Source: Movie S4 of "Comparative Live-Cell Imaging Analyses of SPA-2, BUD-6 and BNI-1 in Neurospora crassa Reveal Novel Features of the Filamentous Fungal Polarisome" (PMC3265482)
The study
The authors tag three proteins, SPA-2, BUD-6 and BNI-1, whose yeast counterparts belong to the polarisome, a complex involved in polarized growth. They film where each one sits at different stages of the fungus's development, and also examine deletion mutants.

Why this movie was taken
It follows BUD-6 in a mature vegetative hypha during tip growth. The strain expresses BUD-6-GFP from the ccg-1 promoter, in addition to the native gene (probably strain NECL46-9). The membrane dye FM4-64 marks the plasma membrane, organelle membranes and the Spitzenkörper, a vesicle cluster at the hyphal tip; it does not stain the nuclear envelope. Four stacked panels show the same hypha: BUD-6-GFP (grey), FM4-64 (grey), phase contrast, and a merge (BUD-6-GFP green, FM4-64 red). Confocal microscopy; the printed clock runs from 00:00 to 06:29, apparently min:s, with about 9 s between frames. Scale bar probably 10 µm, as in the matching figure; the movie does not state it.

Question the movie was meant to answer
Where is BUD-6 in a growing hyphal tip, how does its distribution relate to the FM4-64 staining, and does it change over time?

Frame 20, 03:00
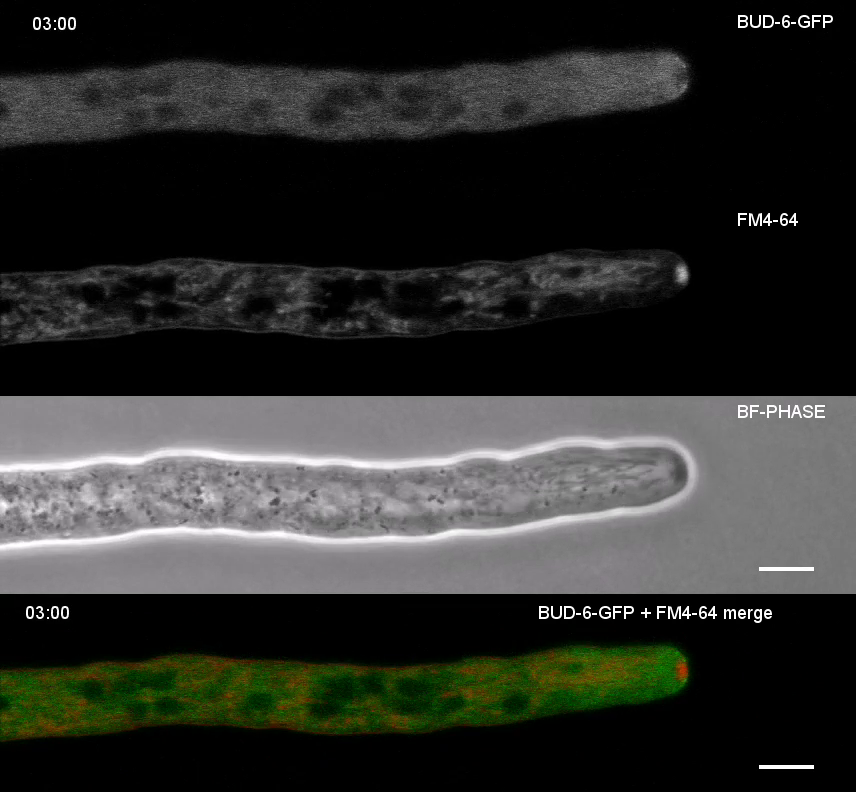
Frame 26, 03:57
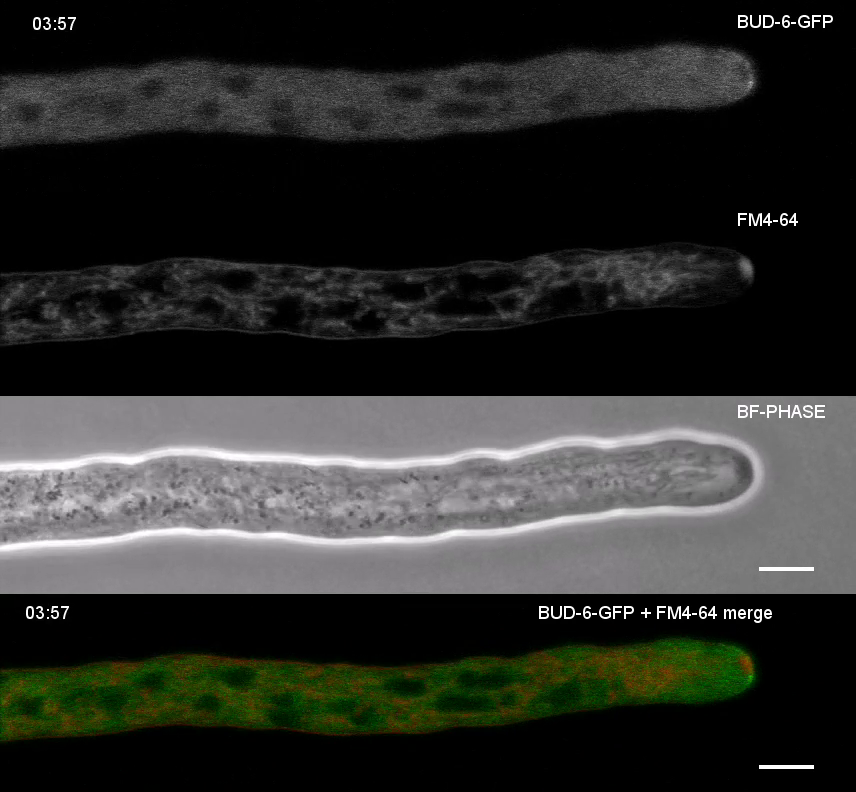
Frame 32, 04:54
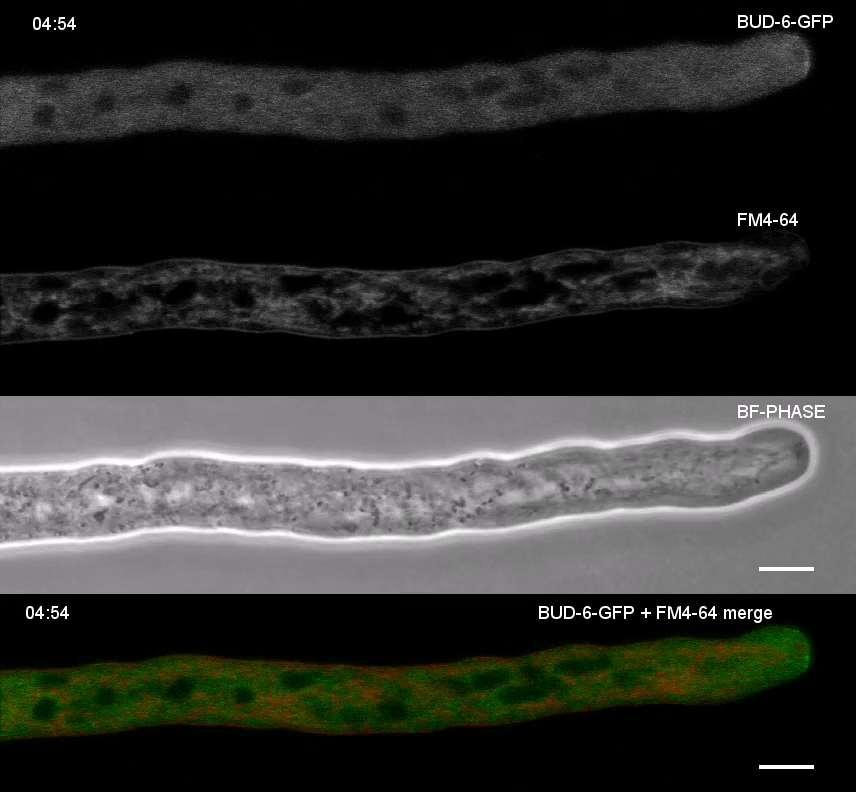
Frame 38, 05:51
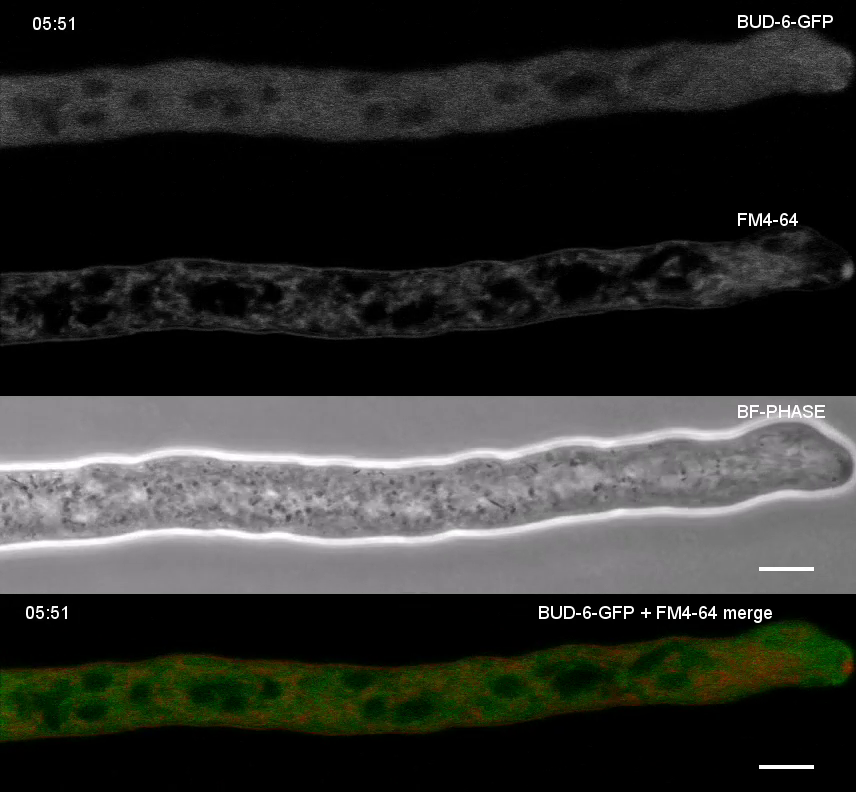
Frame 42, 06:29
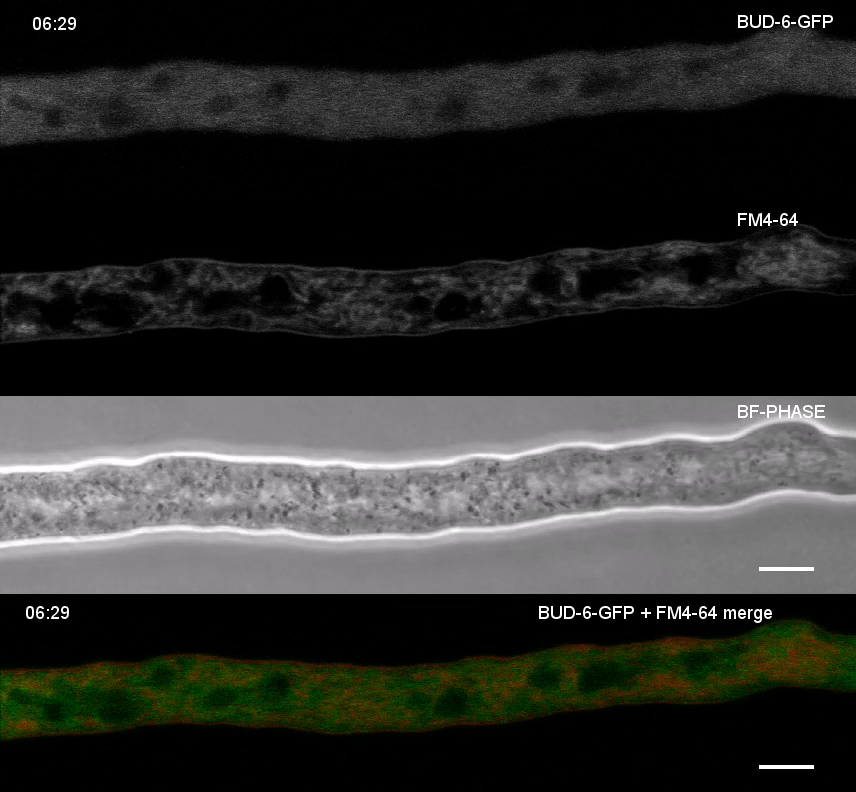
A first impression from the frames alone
The Spitzenkörper is lost and rebuilt in one tip, with slowing and swelling but no branch. FM4-64 shows a compact cluster at 04:45, almost none from 04:54 to 05:13, and a new one by 05:23-05:32. Over the gap the tip slows to about a third to a half of its earlier speed and the dome broadens. A narrower tube then emerges and leaves a fixed bulge. The tip stays in focus in phase contrast and the apical membrane remains outlined, so real dispersal is likelier than defocus. In other Neurospora work, Spitzenkörper loss can precede apical branching; here a single tip resumes. Growth continues slowly without a stained cluster, so some exocytosis must persist, probably spread over a wider area. The trigger is not visible; light stress or an intrinsic event are both possible.

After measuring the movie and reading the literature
Fungal tip briefly loses its stained vesicle cluster
In one fungal tip, filmed once in a single optical plane, the dye-stained vesicle cluster nearly vanishes for about half a minute while growth slows and the tip rounds up, and a cluster then returns nearer the tip's centre as growth resumes, an event already reported in normal hyphae of this fungus.

What cannot be decided comes first. This is one event in one hypha in one optical plane. No z-stack or second vesicle marker exists, and none of 4 other opened movies has a comparable tip.

The Spitzenkörper is the vesicle cluster that steers a fungal hypha. Near the end of Movie S4 its FM4-64 signal nearly vanishes and returns. Against cytoplasm in the same frame it is 2.1-3.2 in frames 25-31, then 0.85, 0.74 and 0.50 (04:54-05:13), then 1.5, 2.2 and 3.4. Only these 3 of 38 frames fall below cytoplasm. A faint residue remains. The tip slows to 3.3 and 7.3 um/min for two steps, the dome flattens, and a narrower tube leaves a bulge. The cluster lay up to 2.4 um off the midline before the loss and returned near it. The broadening alone is not distinctive, because frames 21-22 were as wide with a cluster present.

The observation is confirmed; the interpretation is partly supported. Defocus is unlikely: shaft focus is steady through loss and return and the dome is still cut sharply. But two measurements count against visible dispersal. The phase-dark body keeps normal contrast in the first two frames without stain, weakening only in frames 34-36, and the lost stain is not found elsewhere in the apical 12 um of this plane. Since phase is widefield and FM confocal, the cluster may partly have moved out of plane (about 25%). A real loss of the stained cluster remains likelier (about 70%). Dispersal, widened secretion and the trigger are untested. A later branch beyond the field cannot be excluded.

The source paper shows only the first 60 s of this movie, GFP alone (Fig 3B), and I found no mention of the event. Its Fig 12B shows a related pause with rounding and loss of apical BNI-1 before a side branch. Elsewhere the event is known: a Neurospora coronin paper reports occasional Spitzenkörper disappearance in normal hyphae, filmed with FM4-64, and repeated loss and rebuilding with slowing and rounding in the mutant. Collision and apical-branching work describes gaps of similar length.

What is left is the BUD-6 record. Cortical BUD-6 did not fall in the gap, but the gap frames rank only 3rd, 8th and 13th of 38, and the four-frame mean (2.00) barely exceeds one from frames with an intact cluster (1.94). It suggests at most that a BUD-6 cap can outlast the stained cluster; it does not show that BUD-6 marks the rebuilding site.

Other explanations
1. The cluster moved up or down out of the thin confocal plane while widefield phase still saw it: about 25%. For: phase is widefield and FM confocal (Methods); dark body persists in frames 32-33; no redistributed FM in plane; the cluster was already wandering 2.4 um sideways. Against: the dome is still cut sharply, the phase body itself weakens in frames 34-36, and growth slows.
2. Refocusing artefact: about 3%. Shaft halo goes from 11 px (frame 29) to 8 px (frame 32), so focus did shift just before the loss; but it is 8-9 px through loss and return, and similar changes in frames 15-20 did not remove the cluster.
3. Bleaching or display scaling: about 1%. Bleaching is gradual (mean FM 57.9 to about 39) and cannot recover in 30 s.
4. Light or dye stress as trigger: open, untested. GFP fades from 168 to 89, a real light load, but nothing ties it to the event.
5. Aborted apical branching: compatible with the main explanation; one cluster re-forms before the tip leaves the field, later splitting cannot be excluded.

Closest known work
Nearest: PMC3365027 (opened; its movies could not be viewed). In normal hyphae with CRN-1-GFP and FM4-64 it reports "occasional periods of Spk disappearance", with Movie S2 of an event when the Spk disassembles and coronin patches move to the tip. In the coronin mutant, repeated disassembly and reassembly with slower growth, hemispherical tips and changed direction. Same: stained cluster lost, slowing, rounding, reassembly. Differs: coronin, fimbrin or actin marker rather than BUD-6; the text read does not give duration or tip number for the normal hypha.
PMC6613077 (opened): the Spitzenkörper disappears after head-on collision, with uniform growth and then two tips, and also when a hypha penetrates a PDMS wall; it cites collision-free apical branching with slower growth and a gap of about 45 s. Differs: obstacle, or two tips.
PMC8092280 (opened): CHS-1-GFP lost from the Spitzenkörper with growth arrest in narrow channels.
PMC12704382 (abstract only): Botrytis spheroid or crescent vesicle accumulations, roundness related to elongation.
PMC3265482 (source, opened): Fig 12B as above.
Left as new: only the simultaneous BUD-6-GFP record, n = 1.

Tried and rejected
Saturated panel maxima (255) came from labels. Area gain per frame was too noisy and cropped. Dark-area measures did not show the event: one is contaminated by the wall, the other is 5.95, 7.14 and 4.0 um2 in frames 32-34 against 4.0-9.3 elsewhere. A contour kymograph seemed to show BUD-6 switching sides before the cluster returned; in fixed rows it was a drift of both signals. A surviving BUD-6 exclusion hole: GFP at the dark spot over the arc is 0.95, 0.88, 0.78 in frames 32-34, against 0.63-0.91 in frames 15-31, so shallow and not decisive. Search for FM moved to the dome or subapex: none found. GFP-edge-to-halo gap as a plane test: 0.36, 0.73, 0.73 um in frames 32-34, within the earlier range 0.18-1.09, uninformative. Tip halo values from frame 32 are contaminated by the label and unused. My first draft's summary sentence said the cluster returned to one side; the data say nearer the midline, and this is corrected.

